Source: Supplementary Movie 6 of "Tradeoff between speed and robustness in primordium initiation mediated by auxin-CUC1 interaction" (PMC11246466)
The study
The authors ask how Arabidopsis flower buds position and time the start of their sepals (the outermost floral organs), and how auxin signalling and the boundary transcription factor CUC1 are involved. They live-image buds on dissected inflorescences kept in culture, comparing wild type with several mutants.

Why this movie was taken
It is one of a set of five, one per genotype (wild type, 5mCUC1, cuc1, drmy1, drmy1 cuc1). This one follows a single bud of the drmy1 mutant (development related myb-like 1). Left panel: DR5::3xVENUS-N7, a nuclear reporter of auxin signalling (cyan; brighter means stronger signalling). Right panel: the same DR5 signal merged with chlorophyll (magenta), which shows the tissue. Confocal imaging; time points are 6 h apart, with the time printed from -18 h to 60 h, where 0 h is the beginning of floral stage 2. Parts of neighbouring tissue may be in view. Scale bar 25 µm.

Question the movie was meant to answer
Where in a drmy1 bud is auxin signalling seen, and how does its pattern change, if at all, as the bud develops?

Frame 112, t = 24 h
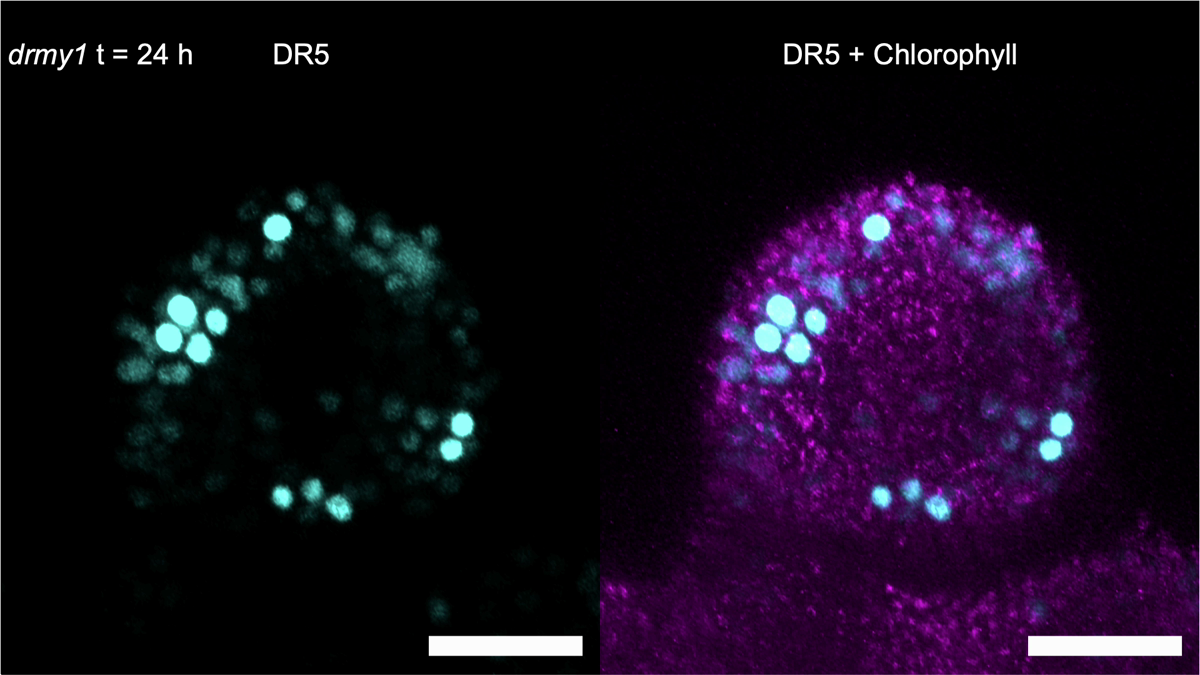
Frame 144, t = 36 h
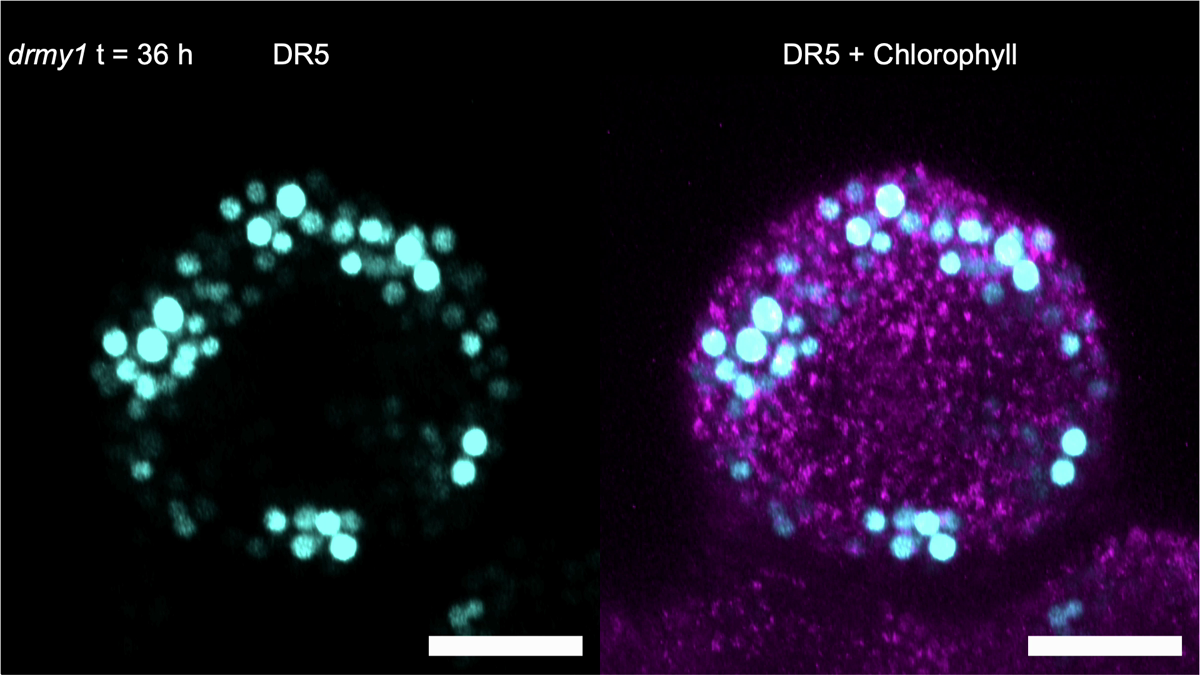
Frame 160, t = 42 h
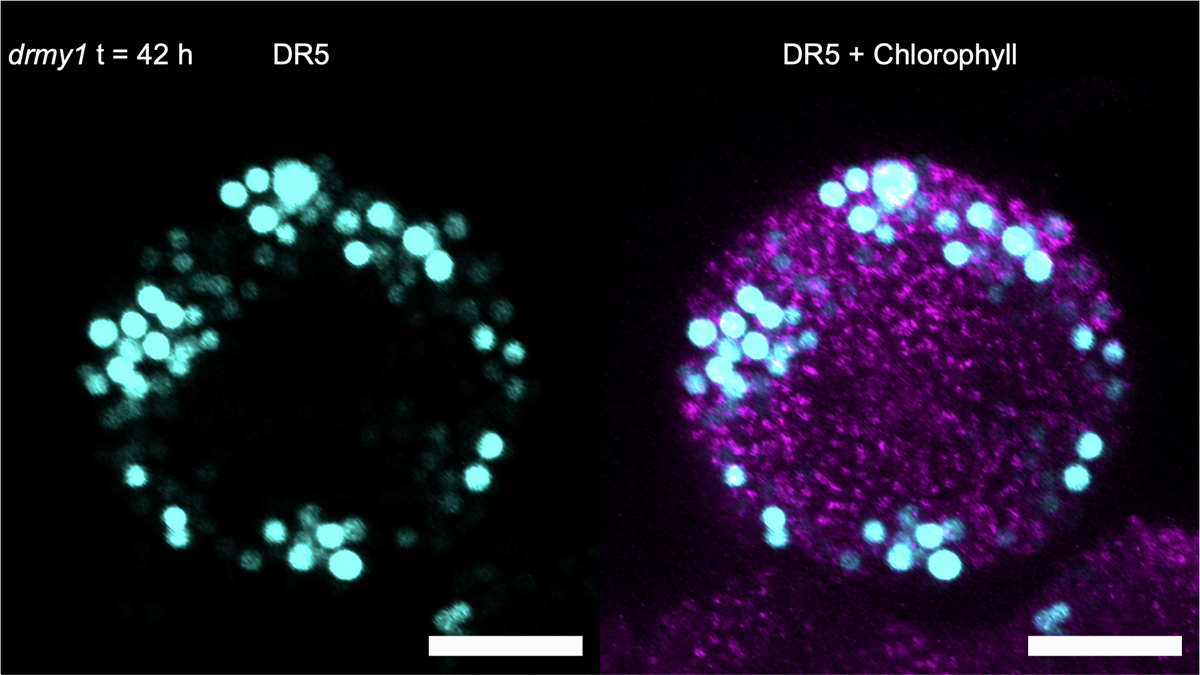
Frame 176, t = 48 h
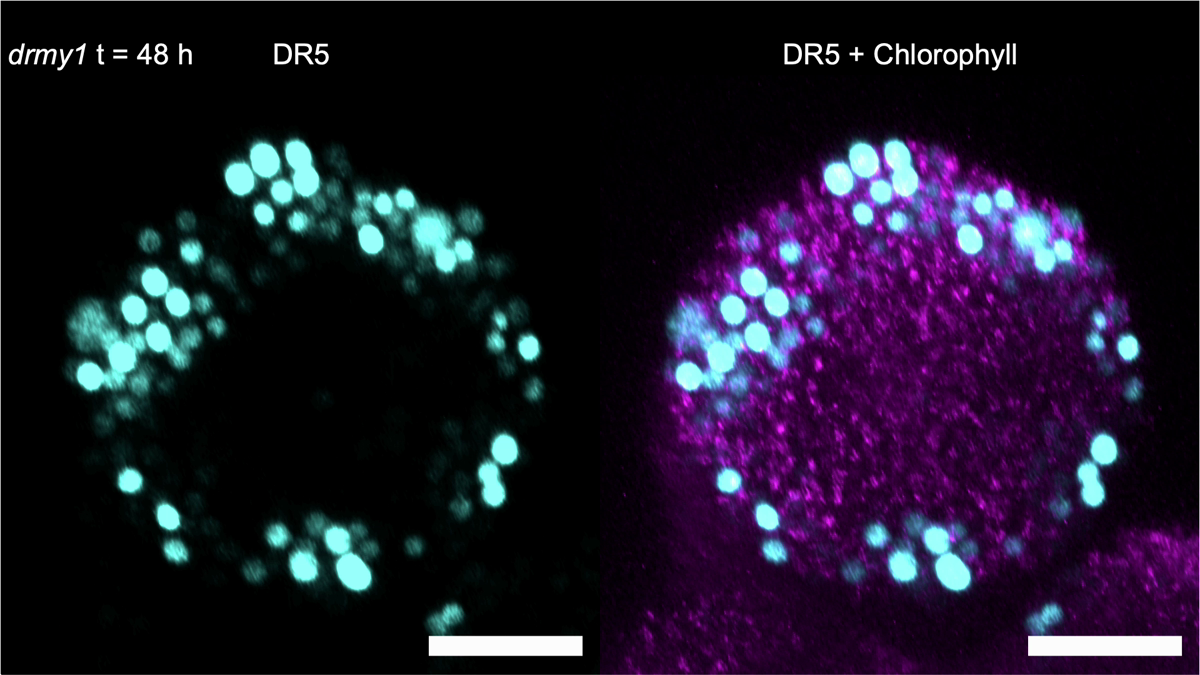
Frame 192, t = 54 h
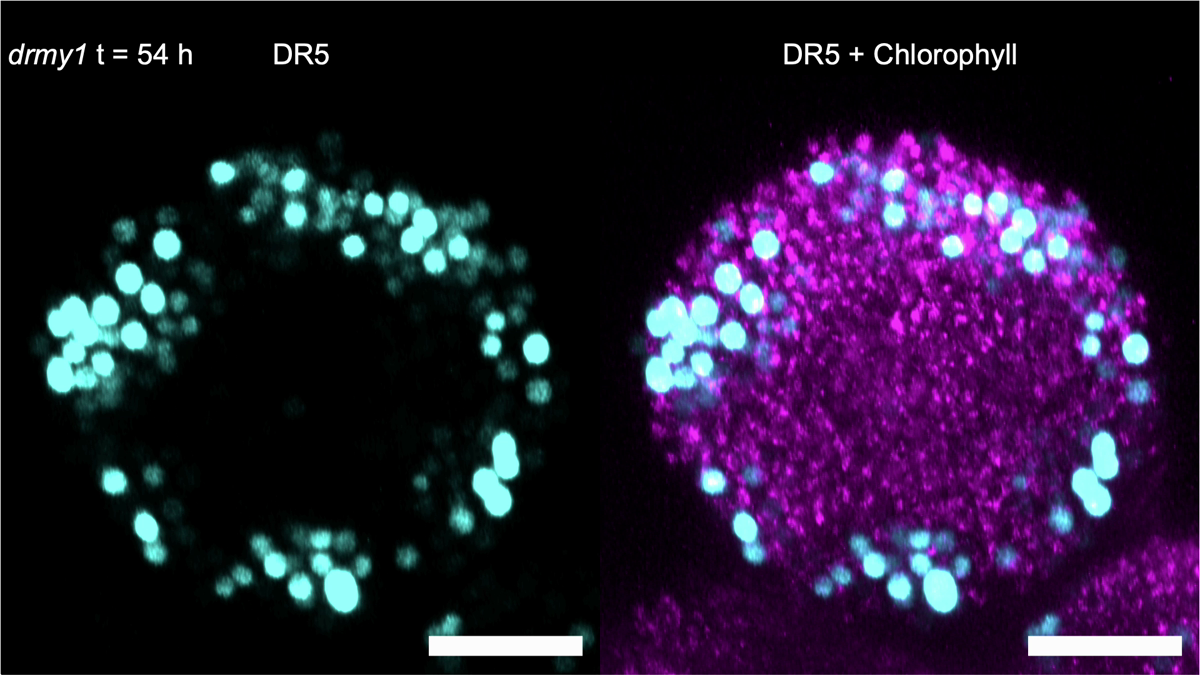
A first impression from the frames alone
Auxin-response sites may share a roughly regular spacing once weak sites are counted, giving about six positions rather than four. Seen: the five strong foci look unevenly spaced, with the widest gap between the oldest lateral cluster and the basal focus. From 42 h a weak pair of DR5-positive cells sits near the middle of that gap, and a few cells brighten between the upper-flank and opposite lateral foci. By eye, neighbouring sites at 60 h are roughly 50-70 degrees apart when the weak pair is included. Known: mutual inhibition through auxin transport can set a characteristic distance between maxima. Inference: drmy1 may keep a spacing rule but focus its flanks late, when the rim is longer, so extra maxima fit. The defect would then lie in timing relative to bud size, not in loss of spacing. This revises the notes' emphasis on irregular spacing and may predict sepal number from rim length at focusing.

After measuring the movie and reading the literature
Extra auxin spots are real; spacing rule unproven
One mutant flower bud does form extra, weaker auxin-signalling spots in the gaps around its rim, as the paper already marks, but these movies do not show that the spots obey a strict spacing rule or appear because the rim is longer.

What these movies cannot test comes first: there is one drmy1 DR5 movie, so no claim about drmy1 buds in general, and CUC1, PIN1 and transport are not imaged in it.

A wild-type Arabidopsis bud marks four places on its rim with high auxin signalling, where four sepals grow. The drmy1 bud marks more. The first reader proposed that, with weak spots counted, about six sites are evenly spaced, and that the mutant keeps a spacing rule but applies it late, on a longer rim.

The extra spots are real. At 24-36 h there are five uneven foci with one open stretch of 134 to 118 degrees. From 42 h a weak pair sits inside it in 4 of 4 images, and the gaps become 44-72 degrees. A second weak group on the other side is about as bright from 48 h. Counted alike there are seven sites, with 60 h gaps of 36-70 degrees.

Evenness is not established. Against randomly scattered nuclei it is unremarkable at 42, 48 and 54 h and borderline at 60 h. Simulated regular sites show that tight spacing would usually be detected, but loose spacing would often be missed. On the other side, 2 of 2 late sites lie near the middle of their gaps. One of these is almost forced by the peak finder's resolution, and the other is modest evidence. A loose spacing preference therefore stays open.

The size argument does worse. The drmy1 bud has five foci at 66 um width; at about 72 um it has five where wild type has four. Wild type leaves arcs of 43-62 um empty while drmy1 fills arcs of about 40 and 56 um. The cuc1 and drmy1 cuc1 buds grow as wide, 89 um, and keep four main sites. Extra strong sites recur in 1 of 4 other movies, 5mCUC1. These are single buds in projection, but a longer rim alone does not explain the extra sites.

The source paper already shows this bud. Its Fig. 4h,m marks seven sites, including both weak ones, and the text says maxima are added as the bud expands. Sepal angles are more variable in drmy1. Slow-growing drmy1 buds, compared later at similar size, make fewer extra sepals, the opposite of what late focusing predicts.

The best account is early irregular patches with later filling of open rim. The filling is seen; its cause, noise amplified by CUC1, is the paper's and is inferred here. New here are only the measured gaps and mid-gap positions in one bud.

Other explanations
1. The reader's reading: spacing rule kept, flanks focus late on a longer rim, so more sites fit.
FOR: weak pair enters the widest gap; 42 h CV 0.16; 2 of 2 late sites near mid-gap; the paper says additional maxima form as the bud expands.
AGAINST (one bud per genotype):
(a) drmy1 is 66 um wide with five foci at 24 h; WT is 77 um at 24 h (WT width may include bud base because of tilt).
(b) At about 72 um drmy1 has five sites, WT four.
(c) drmy1 adds sites in gaps of about 56 and 40 um at 36 h; WT leaves gaps of 43-62 um empty at 60 h.
(d) cuc1 and drmy1 cuc1 reach 89 um like drmy1 but keep four main sites.
(e) In the paper, slow-growing drmy1 buds at similar size but later have a more WT-like average pattern and fewer extra sepals.
(f) 5mCUC1 initiates outer sepals at smaller size yet has variable number.
Size alone is contradicted; a genotype-specific shorter distance is rival 2. Likelihood 0.05 as main cause.

2. Shorter preferred distance in drmy1 and 5mCUC1 because PIN1 responds more strongly. FOR: models shorten distance with more active transport or stronger polarisation response; mid-gap late sites; fits (a)-(d), since genotype and not size matters. AGAINST: early sites uneven (CV 0.45 at 24 h); regularity not above null at 3 of 4 late times. Power for loose regularity is low, and transport was not measured. Likelihood 0.2.

3. Apparent evenness partly produced by which weak sites are counted, plus minimum resolvable separation. FOR: six becomes seven; 3-9 with settings; neighbours under 28 deg are mostly merged. Likelihood 0.7; compatible with the best explanation.

4. Weak pair is noise or neighbouring tissue. AGAINST: on the rim in 4 of 4 images, and marked by the authors. Likelihood 0.02.

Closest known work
Nearest: PMC11246466 (source, opened). Same bud, same seven sites, added maxima on expansion, irregular sepal angles. Left as new: only the measured gaps and mid-gap positions in this one bud.

PMC3264561 (passages opened): Arabidopsis floral meristem transport model; transport ratio sets distance between auxin sites, and early maxima direct where later ones form. Differs: no drmy1; later maxima are inner organs.

PMC12451245 (passages opened): Cardamine hirsuta; space between sepals and CUC activity control whether DR5 maxima form there. Differs: species, petals.

PMC5635696 (passages opened): Dipsacoideae; meristem size relative to primordium size changes organ number. Differs: comparative morphology, no auxin.

PMC5882125 (passages opened): theory of regularly spaced auxin maxima; no flower data.

PMC12148031 (not opened; abstract only): fd fdp and ft tsf flowers have larger floral meristems and variable sepal number.

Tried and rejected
- Six regular sites as a stable count: failed the smoothing and threshold sweep.
- Regularity beyond chance: three nulls, no consistent result. Power check: tight regularity is usually detected, loose regularity is not.
- Mid-gap test: both late sites central, but only weak evidence once minimum separation is allowed.
- First bud-width estimate leaked to the panel edge; replaced in a check.
- Automatic peak counts failed on dim cuc1 laterals (2-4 found; four clusters visible with raised gain), gave 3 in WT at 24 h, and at 60 h gave 6 in 5mCUC1 where inner-whorl cells are included. WT angles are distorted by bud tilt (CV 0.15-0.38 at 36-60 h), so CV is not compared between genotypes.
- Correction to my first submission: it named a paper id that I never searched for or opened (a malformed request, a check, returned nothing). It has been removed.
- Seven literature searches found no paper on a retained spacing rule in drmy1; this is a limited, open-access search.

